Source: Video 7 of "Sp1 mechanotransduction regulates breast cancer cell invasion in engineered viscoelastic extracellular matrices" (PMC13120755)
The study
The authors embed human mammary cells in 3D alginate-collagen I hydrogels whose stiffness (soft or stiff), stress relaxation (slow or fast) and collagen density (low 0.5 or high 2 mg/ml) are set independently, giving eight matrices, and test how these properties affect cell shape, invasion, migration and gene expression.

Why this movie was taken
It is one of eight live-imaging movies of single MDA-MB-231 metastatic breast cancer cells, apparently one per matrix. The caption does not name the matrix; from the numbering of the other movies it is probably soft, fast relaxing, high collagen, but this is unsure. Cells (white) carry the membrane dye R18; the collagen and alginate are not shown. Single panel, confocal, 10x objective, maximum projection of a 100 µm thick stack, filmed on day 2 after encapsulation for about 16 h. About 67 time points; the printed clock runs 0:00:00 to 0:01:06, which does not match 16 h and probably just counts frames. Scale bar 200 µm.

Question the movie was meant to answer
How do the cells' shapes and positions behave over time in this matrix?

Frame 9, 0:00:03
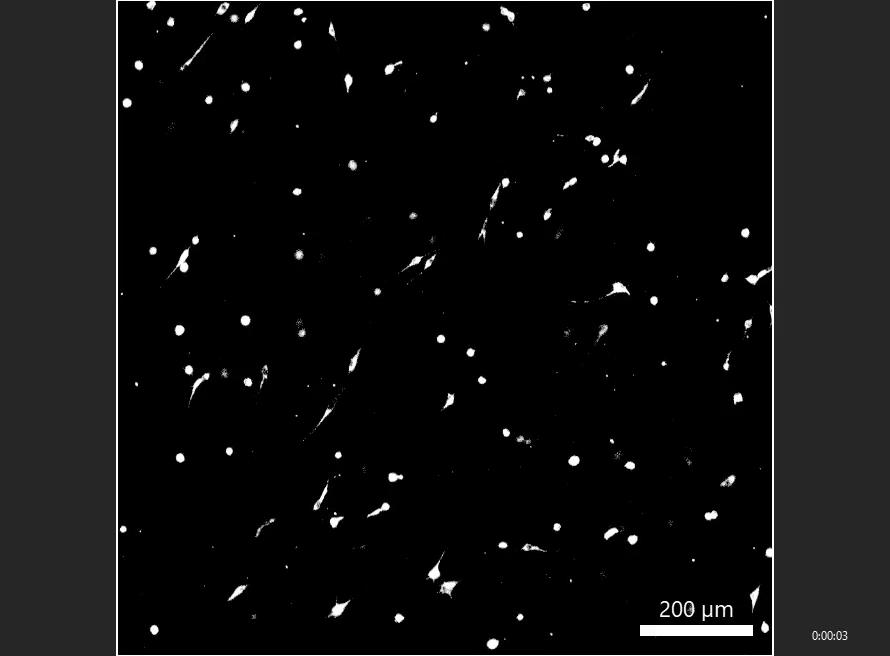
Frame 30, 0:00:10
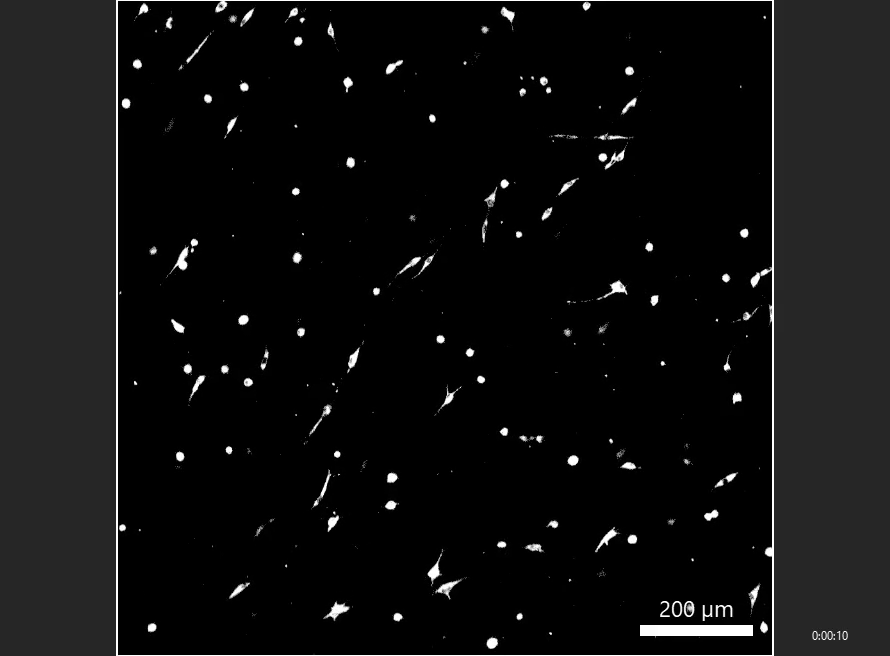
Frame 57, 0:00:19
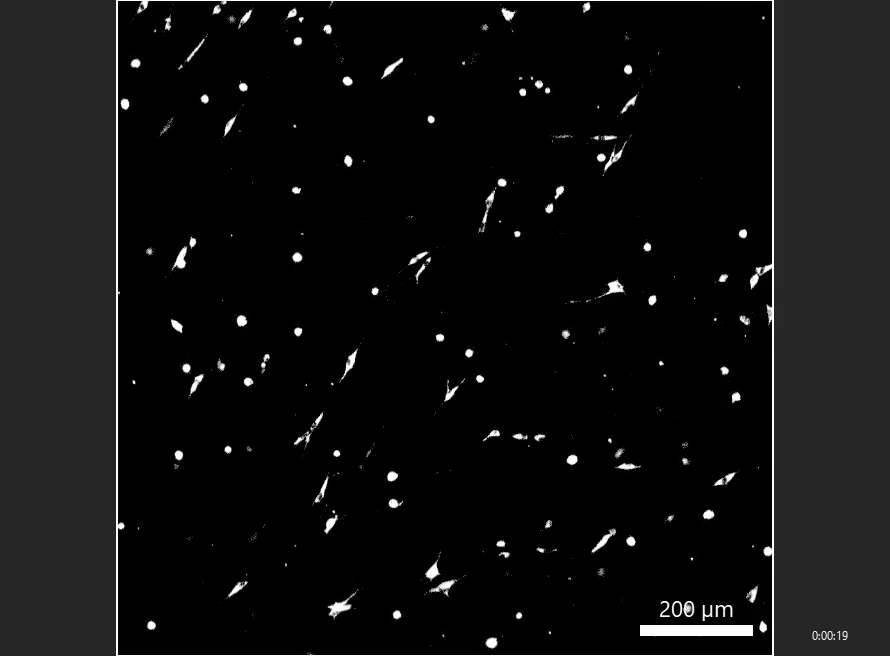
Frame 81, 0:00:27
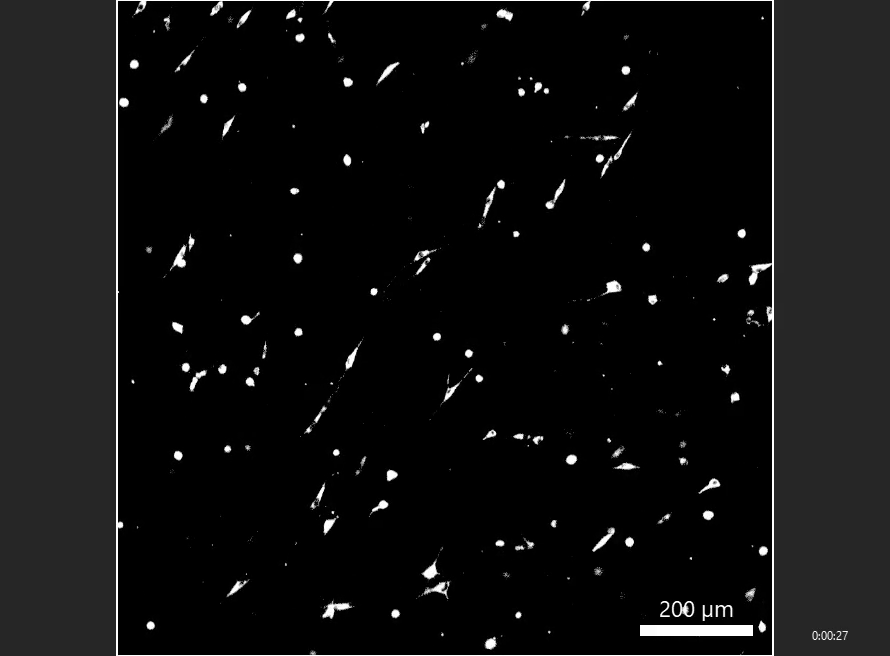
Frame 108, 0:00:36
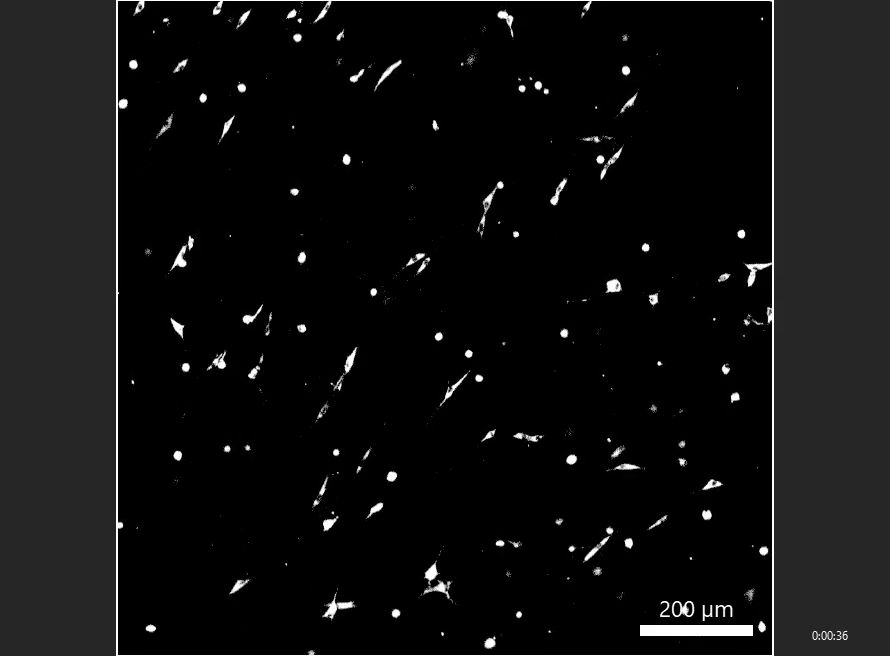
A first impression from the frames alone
A cell repeatedly becomes two-lobed and then a single body again, before finally polarising. Seen: this sphere, slightly larger than most, carries a bud on one side at frame 9 and is smooth by frame 12. It is peanut-shaped at frame 96 and a single body by 102. It is two-lobed again at 124 and 130, single at 141, and from about 147 tapers into a triangular cell with a process. The bud at frame 9 and much of the lobe at 96 point to the same side as the final process. The notes do not report this. Inference: these may be large cell-body blebs that test the matrix before a protrusion holds, or an aborted cytokinesis at 96 that leaves a binucleate cell. Either would mean that some apparently static spheres undergo large shape instabilities before breaking symmetry. Overlap with a second cell in depth is possible, but would have to recur at one site.

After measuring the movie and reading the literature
Round cancer cell bulges, retracts, then grows arms
One breast cancer cell in a gel pushes out a bulge several times, pulls back each time, and finally keeps an arm on the side it had used most, a version of known extend-and-retract behaviour; in most other cells counted, the first bulge did not foretell the final side.

Stated first: the tests that would settle mechanism cannot be run. There is no nuclear, actin or collagen channel, no z-stack, and about 14.5 min between time points. The one predictive test I could run gave weak results.

What is seen concerns one cell. In the lower centre, a cell larger than 97% of 33 round cells becomes lobed three times and recovers: a bud at frames 9-11, a multi-lobed shape at frames 96-101, and a two-lobed shape at frames 123-131. From frame 147 it extends a process to the right and ends three-cornered. The first reader's observation therefore holds, with two corrections. Between episodes the cell was not a plain sphere; it tapered right, and at times lower left. And at frames 96-101 its body moved about 14 µm and came back while other cells stayed still.

It is most likely a single living cell. Area rises only 5-20% in lobed frames and no second body arrives or remains. Failed division fits poorly: the cell was tapered just beforehand, lobes are unequal, and lobing recurs about two hours later on another axis. A doublet in Video 5 looks quite different. Blebs and actin-led protrusions cannot be separated.

Side preference is real in this cell: 4 of 5 returned excursions lie within 15 degrees of the final process. It does not generalise well. Among other late-polarising cells in this movie, the first excursion matched the final side in 2 of 7; over six movies, with this cell, in 11 of 26, where chance gives about 4. Cells in slow gels scored alike, some cells supplied many hits, and several detected episodes were false on inspection. Recurrence beat shuffling reliably in this movie and Video 3, but not in Videos 8, 6 or 1+5. I claim no rule and no matrix effect.

The biology is largely known. The source paper reports protrusions that extend and retract in fast relaxing gels, often without net migration (Fig. 3), without single-cell shape histories in what I read. Wisdom and colleagues show protrusion-retraction cycles before migration in the same cell line in alginate networks, with lasting channels. What is left as new is small: blunt body lobes and one out-and-back body shift, in one cell. A blind count of early lobe direction against outcome, from z-stacks with a collagen channel, would be the next test.

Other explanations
1. Large blebs as the type of lobe, within the explanation above (about 25-30%). For: blunt, knobbed outlines at T3, T32, T41. Against: blebs usually last about a minute (established knowledge), below the sampling, and at T32-T33 the whole body shifts. Untested.
2. Aborted cytokinesis at T32 leaving a binucleate cell (about 3%). For: lobed for two time points. Against: tapered with a tail just before, lobes unequal and more than two, body displaced then restored, lobing recurs at T41 about 2 h later on another axis. One doublet in Video 5 keeps two equal lobes from about T11 to T66; I did not see it form from a clear mitosis, so it is a shape control only. No nuclear marker.
3. Overlap with a second cell in depth (about 4%). Against: area does not approach two cells, none arrives or leaves, sides differ. No z-stack.
4. Stage jump, drift or spliced frames (about 1%). Against: checks.
5. Death blebbing (about 1%). Against: the cell ends spread (133 px) with several processes.

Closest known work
Nearest: PMC6175826 (opened as passages; Wisdom 2018). Same: MDA-MB-231, alginate network, oscillatory protrusions before motility, Fig. 2i a cell 'exhibiting protrusion and retraction cycles prior to migrating'; densified matrix and lasting channels. Differs: rBM not collagen, LifeAct, EGF, narrow invadopodia-like protrusions. Left as new: blunt body lobes and one ~14 µm out-and-back body shift, in 1 cell.
PMC13120755 (source, opened): extend-retract protrusions in fast gels; no single-cell shape history.
PMC4589685 (opened as passages): at 1 mg/ml collagen most protrusions keep the original cell axis over 12 h; elongated cells, no alginate.
PMC9395190 (opened as passages): protrusion-retraction cycles and symmetry breaking in cell-derived matrix.
PMC4872764 (opened as passages): round and elongated division of MDA-MB-231 in collagen; no failed division in passages read.
Not opened (listings): PMC9016622, PMC11327030, PMC7465517.

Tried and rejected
Prediction test, run for this revision (mid setting): cells that polarise late and had an earlier returned excursion. First excursion within 30° of the final side: this movie 3/8 (2/7 without the index cell), Video 3 2/5, Video 8 2/6, Video 6 1/1, Video 1 1/1, Video 5 2/5; total 11/26, chance about 4/26. Other settings: totals 12/34 and 6/19; this movie 4/9 and 2/7. Episodes here 8/18, of which the index cell gives 4 (4/13 without it). Above chance overall, but most cells fail, one cell often supplies many hits, the final direction is often unsteady, and slow-gel cells score alike. So prediction and matrix dependence are not supported.
Same-side recurrence against shuffle, four settings: this movie 0.45-1.00 v 0.02-0.16 (5-11 cells, index cell not included by its filter), Video 3 0.44-0.51 v 0.15-0.20 (8-20 cells), Video 8 above at one of four, Video 6 at none, Videos 1+5 p 0.06-0.66. First-to-last agreement at the first setting: 4/11 here, 8/20, 5/21, 2/10, and 6/16 in slow 1+5, which goes against a fast-gel effect. Inspection of 11 cells found false episodes (touching or passing cell, edge, dim noise), so p values are too optimistic.
Stage jump rejected; overlap and failed division unlikely. Summed intensity near the cell can include its neighbour, so I used label area.

